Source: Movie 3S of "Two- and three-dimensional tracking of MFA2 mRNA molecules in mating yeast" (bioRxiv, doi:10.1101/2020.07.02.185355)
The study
The authors film fluorescently labelled mRNA granules in living budding yeast (Saccharomyces cerevisiae) treated with the mating pheromone α-factor, which makes cells grow a protrusion called a shmoo. They track granules in 2D and 3D to describe how MFA2 mRNA, which encodes the a-factor pheromone, moves in the cell.

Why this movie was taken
It is the fast 2D recording, made without z-scanning to gain time resolution. Wild-type MATa cells carry MFA2 mRNA tagged with U1A-binding sites plus U1A-GFP, so green spots are labelled MFA2 mRNA granules. Cells had 3 nM α-factor for 2 h. According to the matching figure, a rudimentary shmoo is on the upper left side of the cell. Widefield fluorescence, one panel, 0.055 s per frame, about 20.5 s in total, shown slowed at 10 frames/s. Clock at bottom left; scale bar 2 µm. The small coloured mark or line is a software track overlay for a low-intensity granule, coloured by time (bar at bottom right), not fluorescence.

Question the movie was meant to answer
How do MFA2 mRNA granules, particularly the faint ones, move on a sub-second time scale, and along what paths?

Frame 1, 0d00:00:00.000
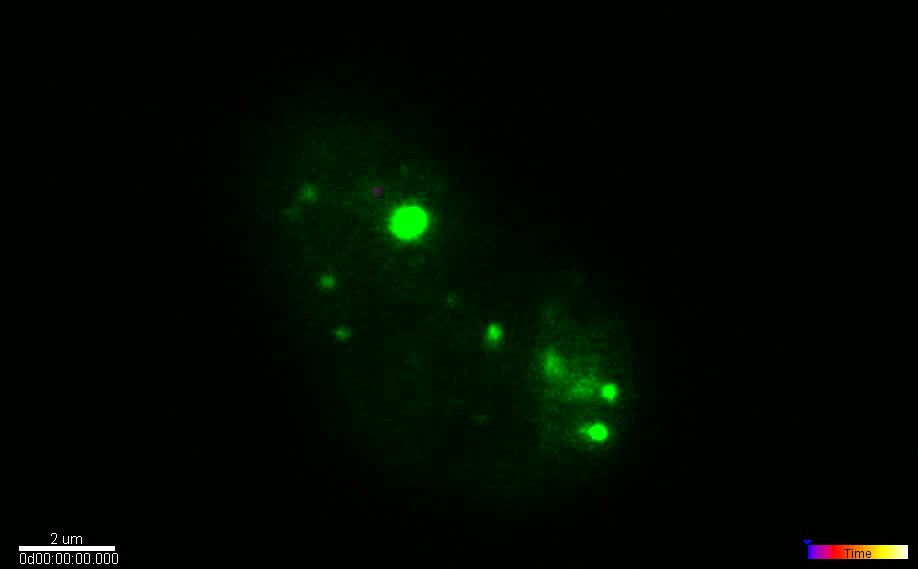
This MATa yeast cell is responding to α-factor: receptor Ste2 signals through a G protein and MAPK cascade, which is known to arrest the cell in G1 and polarise Cdc42, actin and secretion toward a shmoo. MFA2 mRNA encodes the precursor of a-factor, the cell's own pheromone. Earlier work places this mRNA in granules, some related to P bodies, that gather near the shmoo, probably so that a-factor is made near the mating site. That is disputed: endogenously tagged MFA2 mRNA was later found in the cell body, with its P-body association attributed to overexpression (PMC8137142). U1A-GFP bound to the tagged transcripts reveals the granules, while unbound U1A-GFP probably contributes the dim cytoplasmic haze.

After 2 h of pheromone, the cell already holds granules of very unequal mRNA load. One dominant granule lies in the shmoo-side half, set back from the tip; its apparent 0.8 µm width is inflated by saturation and blur. Small, faint granules, probably carrying few transcripts, lie along one flank, while three brighter ones sit mid-cell and at the opposite end, so MFA2 mRNA is not all gathered at the shmoo. A diffuse patch at that far end could be out-of-focus granules or an organelle.

The tracked faint granule starts about 1 µm from the dominant one. Imaging every 55 ms can test whether it diffuses, stays tethered or makes directed runs, though only in projection.

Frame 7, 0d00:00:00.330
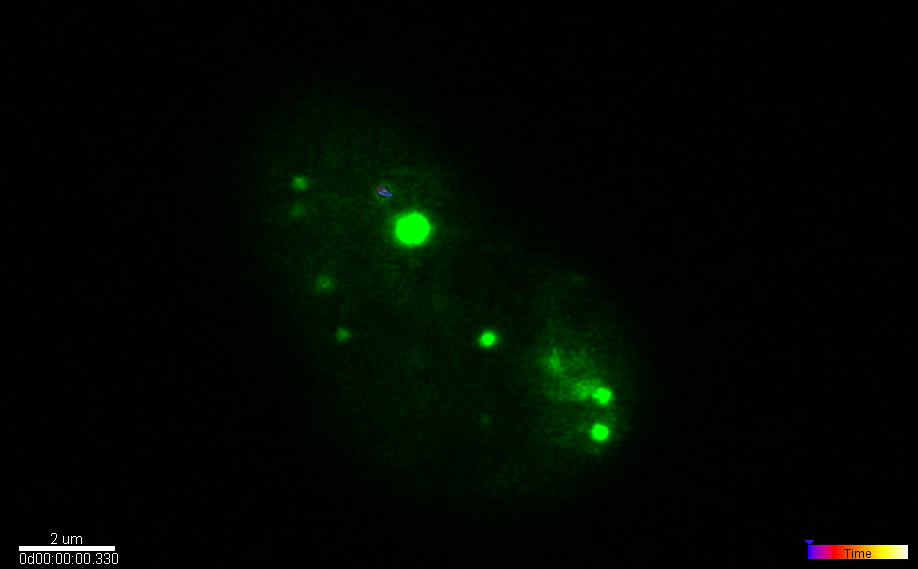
Over this first third of a second, the MFA2 granules jostle locally rather than travelling to the shmoo. The tracked faint granule shifts by up to about 0.3 µm, then doubles back to within roughly 0.1 µm of its start, which fits confined or slow diffusion better than a sustained run. A faint granule near the shmoo-side flank makes the largest net move, about 0.3 µm, while another further down that flank barely moves. The dominant granule creeps about 0.15 µm back from the shmoo side, so granule load alone does not set mobility; local crowding or tethering probably contributes.

Neighbours move in different directions and by different amounts, which argues against whole-cell drift. Yeast secretory vesicles pulled by the class V myosin Myo2 travel at about 3 µm/s (PMC9671497), or nearly 1 µm in this interval, and no granule clearly does that. Localised mRNAs such as ASH1 use a different class V myosin, Myo4 (PMC3281097), and slower transport could still hide within these small steps. The mid-cell granule changes from elongated to compact, perhaps two unresolved granules or one reorienting.

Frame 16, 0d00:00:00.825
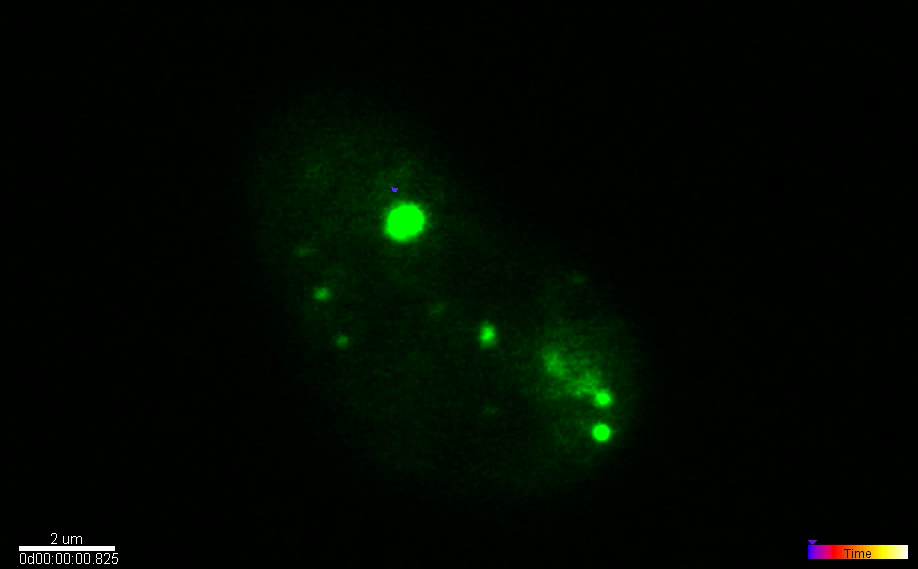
One faint MFA2 granule now makes the kind of persistent excursion the earlier interval lacked. The second granule along the shmoo-side flank travels about 0.85 µm in half a second, without visible reversals and slowing near the end. That average, about 1.7 µm/s, is within the range of class V myosins, but the granule moves away from the shmoo. Myo2 and the mRNA carrier Myo4 normally walk toward the growing tip, and actin cables extend the other way at only about 0.5-1 µm/s (PMC4480850), so cytoplasmic flow or a chance diffusive run is also plausible. Its two flank neighbours shift the same way by only 0.1-0.25 µm.

The dominant granule first backs up slightly, then moves about 0.2 µm toward the shmoo, while the far-end pair stays nearly fixed, probably tethered or crowded. The foremost flank granule blurs and vanishes, and the tracked one is no longer detected after a small net shift; both probably left the focal plane. The mid-cell granule elongates again, keeping an unresolved pair plausible.

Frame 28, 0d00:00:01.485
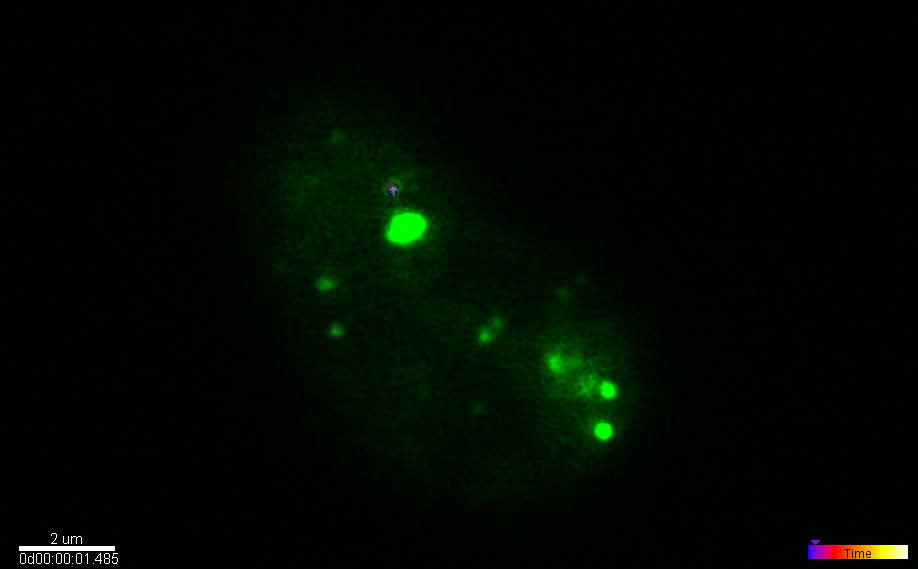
The fast flank granule does not keep running. It stops, returns about 0.5 µm toward the shmoo by 1.1 s and then fades, probably by leaving focus, while its two flank neighbours shift only 0.2-0.25 µm the same way. This weakens the motor-run reading and favours a chance excursion or local cytoplasmic flow. The dominant granule meanwhile creeps about 0.1 µm the other way, so the whole cell is not drifting.

The tracked faint granule is detected again where it was lost, so its loss was temporary. The straight 0.4 µm segment in its trail starts on a separate dim granule that has been visible since the first frame, so it is probably a linking error rather than a jump. The granule itself only jitters, within roughly 0.2 µm, suggesting confinement or tethering beside the dominant granule.

The mid-cell granule first rounds up, then shows two lobes about 0.4 µm apart, strengthening the case for two neighbouring or loosely linked granules. At the far end, one of the pair moves about 0.2 µm while its partner barely shifts, so they are not rigidly joined. A faint granule becomes visible within the shmoo, then moves slightly back from the tip. It probably came into focus, so its appearance alone does not show delivery.

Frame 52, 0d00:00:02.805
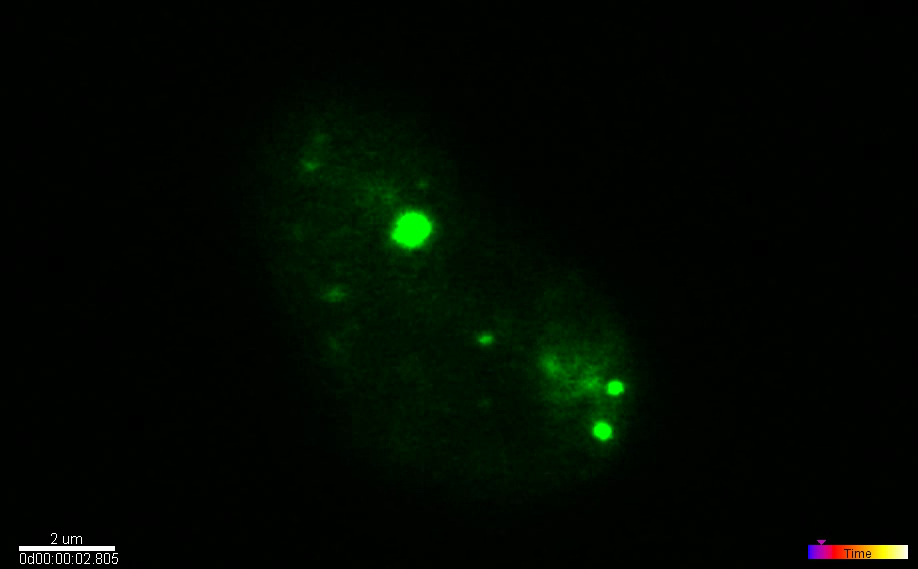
The faint MFA2 granules wander and drift through the focal plane, while the brightest stay put. The tracked granule moves with turns, only 0.2-0.3 µm at a time, until about 2.25 s, then loses its detection again; it never makes a sustained run. A diffuse glow persists near its last position, and another faint spot lies beside the dominant granule, so it has probably moved in depth rather than disassembled.

The mid-cell pair comes apart: the dimmer lobe moves to about 0.5 µm from its partner, closes again near 2.6 s, then fades from view, while the brighter one stays within about 0.25 µm. This supports two separately moving granules rather than one reorienting.

In the shmoo, the faint granule seen earlier crosses about 0.4 µm one way, then roughly 0.75 µm back by 2.4 s, mostly sideways. A second becomes visible beside it from about 2.5 s with no traceable path, so focus entry is as likely as delivery. Two flank granules shift about 0.25 µm away from the shmoo and blur, while a dim third reappears and drifts about 0.45 µm the other way, so no shared flow is evident. Far-end granules barely shift, still consistent with tethering or crowding.

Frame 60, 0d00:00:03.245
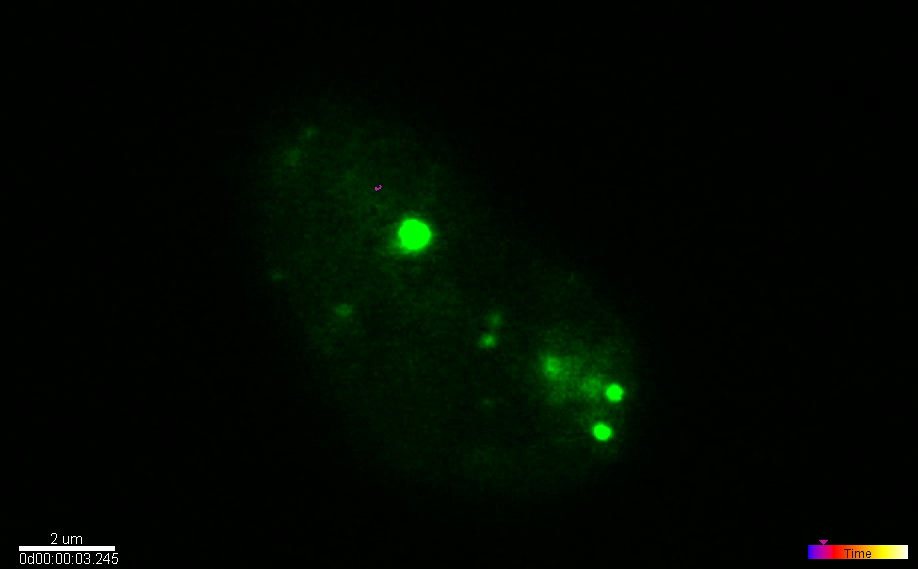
The faint MFA2 granules still move independently and in no common direction. The mid-cell companion returns as a dim haze, then becomes a spot about 0.45-0.5 µm from its brighter partner, which barely moves. This supports the earlier reading that it left focus rather than dissolved, and perhaps that the two are loosely linked.

One flank granule moves about 0.4 µm away from the shmoo without clear reversal, roughly 0.9 µm/s, while its rear neighbour fades. Two shmoo granules meanwhile shift 0.25-0.4 µm the opposite way, roughly tipward, and blur. That shared motion could reflect local flow or guidance, but it is too short to establish actin-based delivery.

The tracker picks up a faint granule beside the dominant one for about 0.2 s; it makes a small hook of about 0.15 µm, again without a run, before detection ends. The dominant granule briefly bulges on one side, probably an overlapping small granule or an irregular cluster. The far-end pair shifts 0.1 µm or less.

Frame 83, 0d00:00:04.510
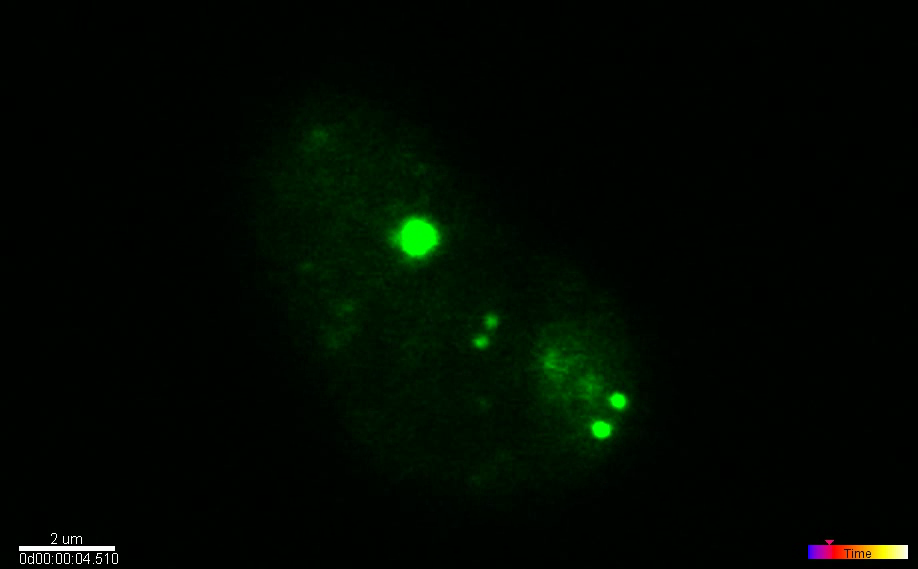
The two mid-cell MFA2 granules approach and then part again, apparently without fusing. Their spacing falls from about 0.45 µm to an elongated, poorly resolved spot by 3.85 s, then returns to nearly 0.5 µm by 4.51 s. Because they repeatedly separate yet stay neighbours, a loose link or shared cytoplasmic pocket seems likely, though depth could make the contact only apparent.

The two faint shmoo granules also converge: about 0.5 µm apart at 3.5 s, they become one unresolved, brighter spot by 3.6 s as the one farther from the tip sharpens and shifts about 0.4 µm sideways. The joint spot pauses, then fades by about 4.0 s; a dim spot seen nearer the tip at the end may or may not be one of them. Chance overlap in projection explains this as well as contact does. Flank granules also blur and reappear as haze. Neither pattern shows sustained delivery to the tip, and no faint-granule track is displayed at the end.

One far-end granule moves about 0.2 µm, narrowing the pair's gap from 0.9 to 0.7 µm, while its partner barely moves, as expected for separate confinement. The dominant granule stays within about 0.1 µm; its apparent enlargement probably reflects focus, although added mRNA cannot be excluded.

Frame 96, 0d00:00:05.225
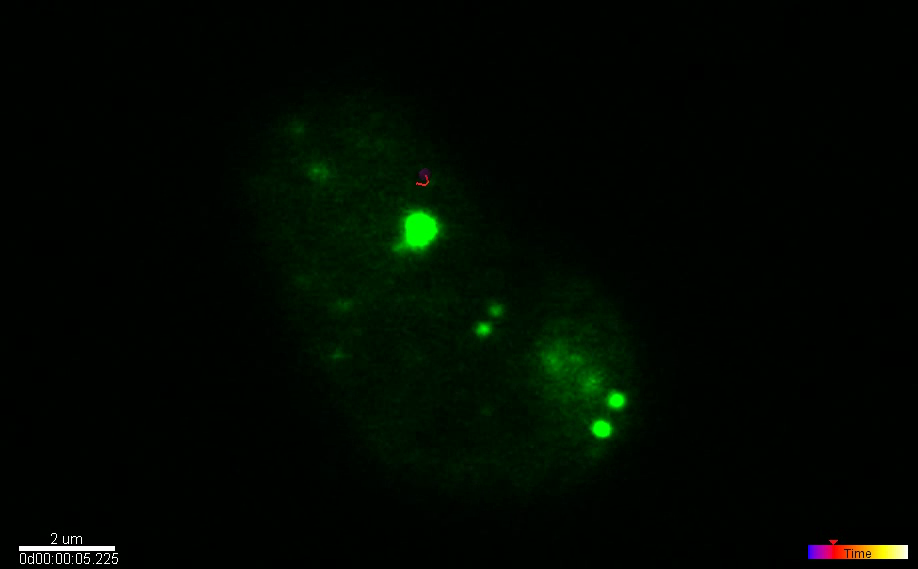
The mid-cell MFA2 pair now moves as a unit: both granules shift about 0.25 µm toward the shmoo while staying 0.45-0.5 µm apart and keeping their orientation, although one dims briefly. This strengthens the case for a loose link or shared pocket. The dominant granule moves about 0.2 µm the same way while the far-end pair stays fixed, so local cytoplasmic motion is likelier than whole-cell drift.

The tracker picks up a faint granule about 1 µm from the dominant one. In about 0.3 s it moves sideways, then turns sharply, for a net 0.3 µm, again resembling short diffusive steps rather than a motor run.

The dominant granule's shoulder, on its side facing the granule-bearing flank, becomes a distinct protrusion, probably a small granule separating from or sliding past it; shedding of mRNA is not established. In the shmoo, a granule sharpens from about 4.7 s, moves about 0.4 µm, then jumps back sideways. Flank granules refocus with only small shifts, so delivery to the tip is still not evident.

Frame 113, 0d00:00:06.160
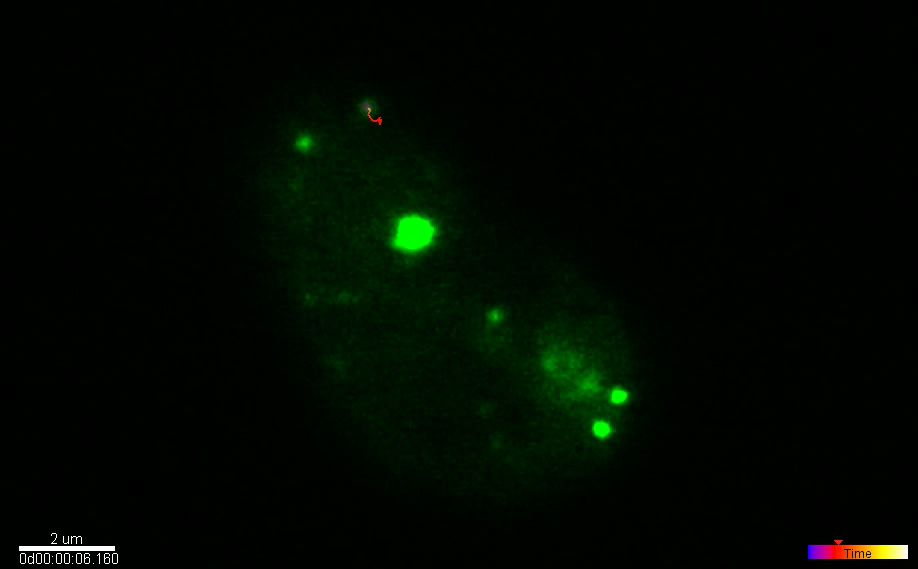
The faint MFA2 granules in the shmoo are now the most mobile, and one makes a net tipward excursion. It shifts sideways, comes into sharper focus, then ends about 0.7 µm nearer the tip in 0.9 s, if it is the same granule throughout. Roughly half of that comes in the last 0.17 s. An actin-guided step is possible, but the halting path also suits diffusion.

The straight 1.7-1.8 µm track segment appearing by 5.72 s would require over 10 µm/s, too fast for Myo2, so the tracker probably linked two different granules. The granule it now follows, at the shmoo's edge, drifts tipward by only 0.2-0.3 µm.

The dominant granule's protrusion thickens, then draws back into its outline, arguing against lasting shedding; a loosely attached or overlapping granule fits better. The mid-cell pair reorients at roughly constant spacing before one partner fades to haze, probably by moving in depth. Flank granules dim, while the far-end pair stays confined.

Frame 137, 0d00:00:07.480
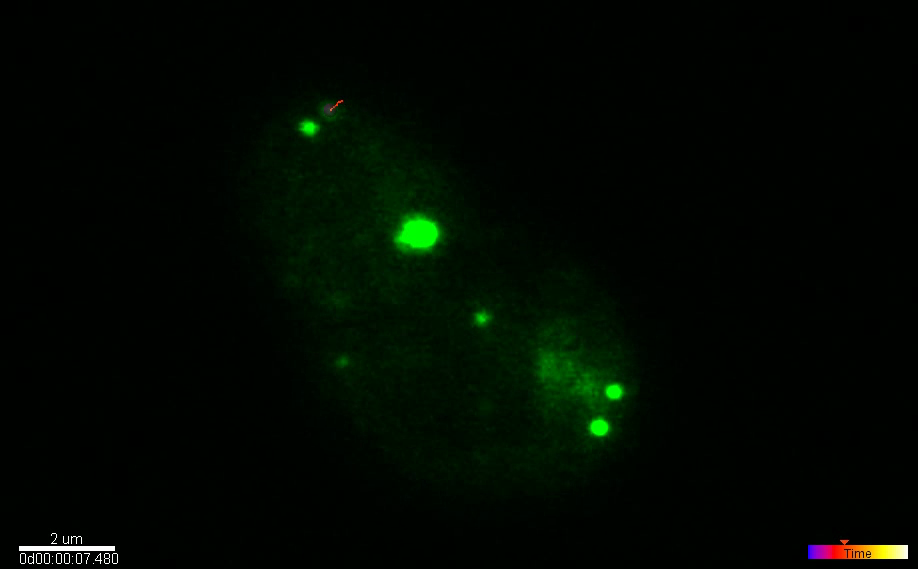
The tracked faint MFA2 granule makes its most persistent excursion so far, along the shmoo's margin. It loiters until about 6.6 s, jumps about 0.3 µm by 6.82 s, then advances in smaller steps, covering about 0.8 µm in 1.3 s. The average, near 0.6 µm/s, suits motor or actin-guided movement, and its edge-hugging path hints at a cortical guide. Yet shmoo granules in this cell spread at roughly 0.05-0.07 µm²/s, which would typically carry one 0.5-0.6 µm in that time, so chance could carry it as far.

The second shmoo granule turns back and sideways and looks elongated until about 6.9 s, when it resolves into two spots about 0.5 µm apart; two granules had probably overlapped. Only one stays sharp, ending about 0.3 µm nearer the tip. It and the tracked granule close from about 1.5 to 0.55 µm, probably not by a shared flow, given their different routes; clustering is not shown.

A rear flank granule sharpens with little lateral shift, as expected for motion in depth. The dominant granule's shoulder smooths and returns, supporting a loosely attached neighbour. The visible mid-cell granule drifts nearly 0.3 µm without its companion; the far-end pair stays confined.

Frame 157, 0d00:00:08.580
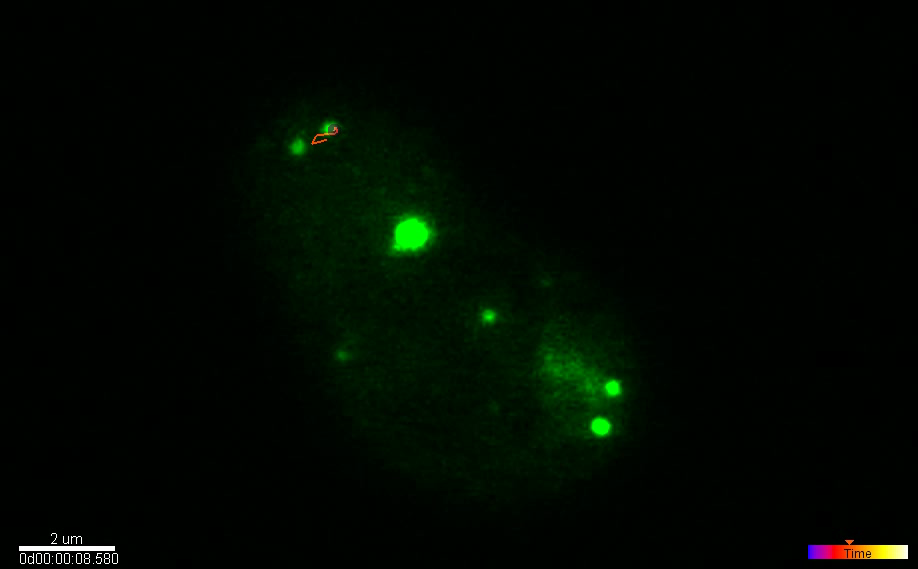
The two shmoo granules meet, then part, and neither holds its position near the tip. From 0.55 µm apart they overlap in one irregular, poorly resolved spot between about 7.87 and 8.36 s, then separate to nearly 0.8 µm by 8.58 s. Stable fusion of the mRNPs is therefore unlikely, and depth could make the contact only apparent. Both end roughly 0.4 µm farther from the tip, so the tracked granule's earlier advance now looks less like committed delivery. The looping trail is weak evidence for either granule's path: during the overlap it hops 0.35-0.4 µm back and forth between successive frames, as expected if the tracker swaps identities. Afterwards the brighter granule is dimmer and the tracked one brighter, which fits a swap or a shift in focus.

The dominant granule's shoulder extends again into a lobe about 0.5 µm from its centre, then largely withdraws. Repeated extension without release supports a loosely attached small granule. The mid-cell granule shifts about 0.15 µm without its companion, and the far-end pair remains confined.

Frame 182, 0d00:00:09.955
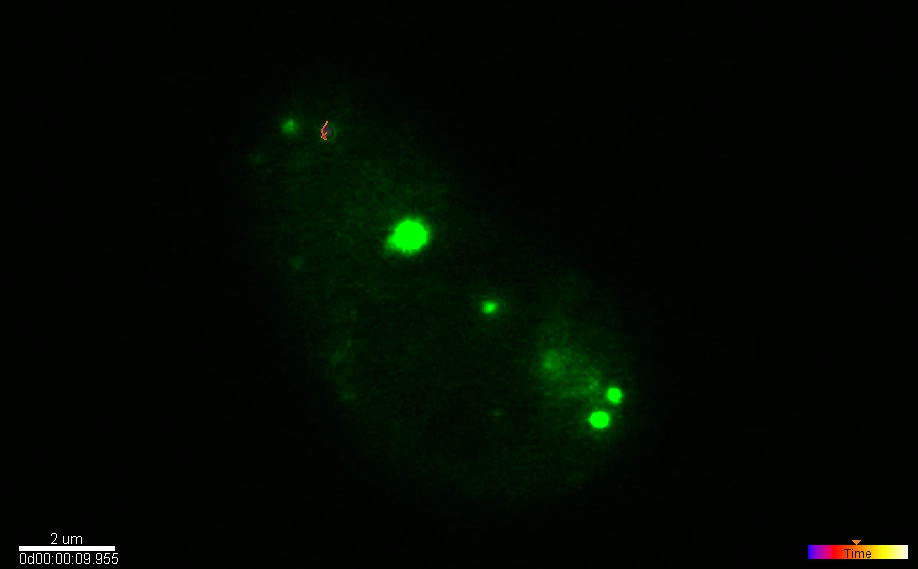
One faint MFA2 granule makes a short, fast move toward the shmoo tip, but delivery is not demonstrated. The tracked granule lingers until about 8.8 s, then advances roughly 0.7 µm by 9.13 s and blurs. At about 2 µm/s, this tipward move is compatible with a class V myosin or actin guidance. However, the other shmoo granule jumps about 0.5 µm roughly tipward at the same time, then partly backtracks, so local flow or coincident diffusion also fits. The mid-cell granule moves slightly the other way, arguing against whole-cell drift.

By 9.74 s tracking resumes about 0.6 µm farther back from the tip. This could be the same granule returning, or the third faint spot glimpsed between the two at 8.8 s.

The dominant granule's lobe extends, withdraws and re-forms without release, still suggesting a loosely attached neighbour. The far-end pair narrows from 0.85 to 0.6 µm as each granule shifts about 0.15 µm, so confinement permits slow separate motion. The flank granule fades to haze, probably leaving focus.

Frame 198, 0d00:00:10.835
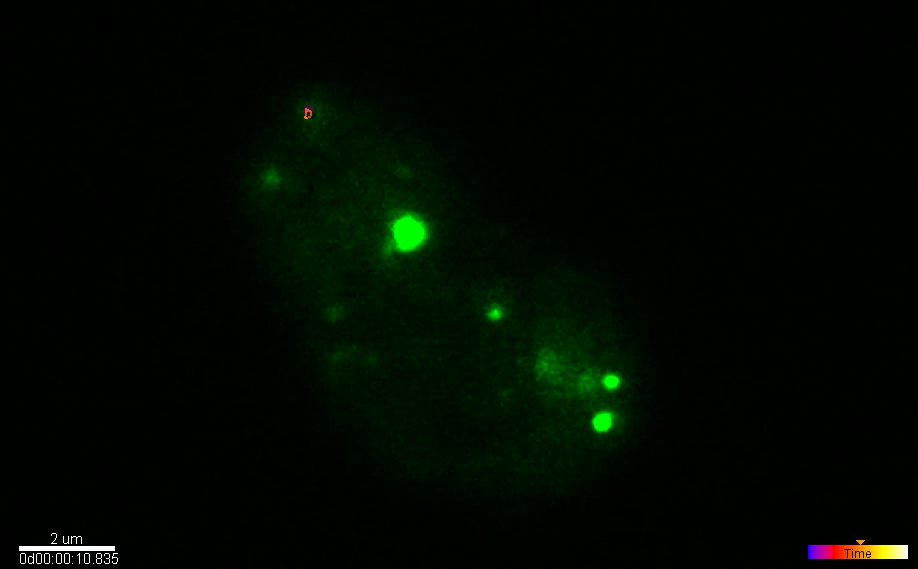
The two faint MFA2 granules in the shmoo part in opposite directions. The tracked one, still dim, shifts about 0.45 µm roughly tipward by 10.23 s and slightly farther by 10.45 s, then jitters within roughly 0.15 µm near the tip, which suggests brief capture or confinement, though the dwell is too short to show anchoring.

Its neighbour stays put until 10.23 s, then blurs and slides about 1 µm back along the shmoo margin by 10.67 s before nearly stopping. It can be followed through a chain of small steps, so it is probably one granule moving in depth as it goes. At about 2 µm/s, this runs against the usual direction of class V myosins and exceeds typical actin-cable extension (about 0.5-1 µm/s; PMC4480850). An unusually long diffusive run is possible; the opposing paths argue against one shared flow.

The far-end pair widens again from 0.6 to about 0.95 µm, mostly through one partner, so its earlier narrowing was reversible confined motion. The dominant granule's lobe again lengthens, then withdraws without release, while a faint flank granule re-emerges, probably from another depth.

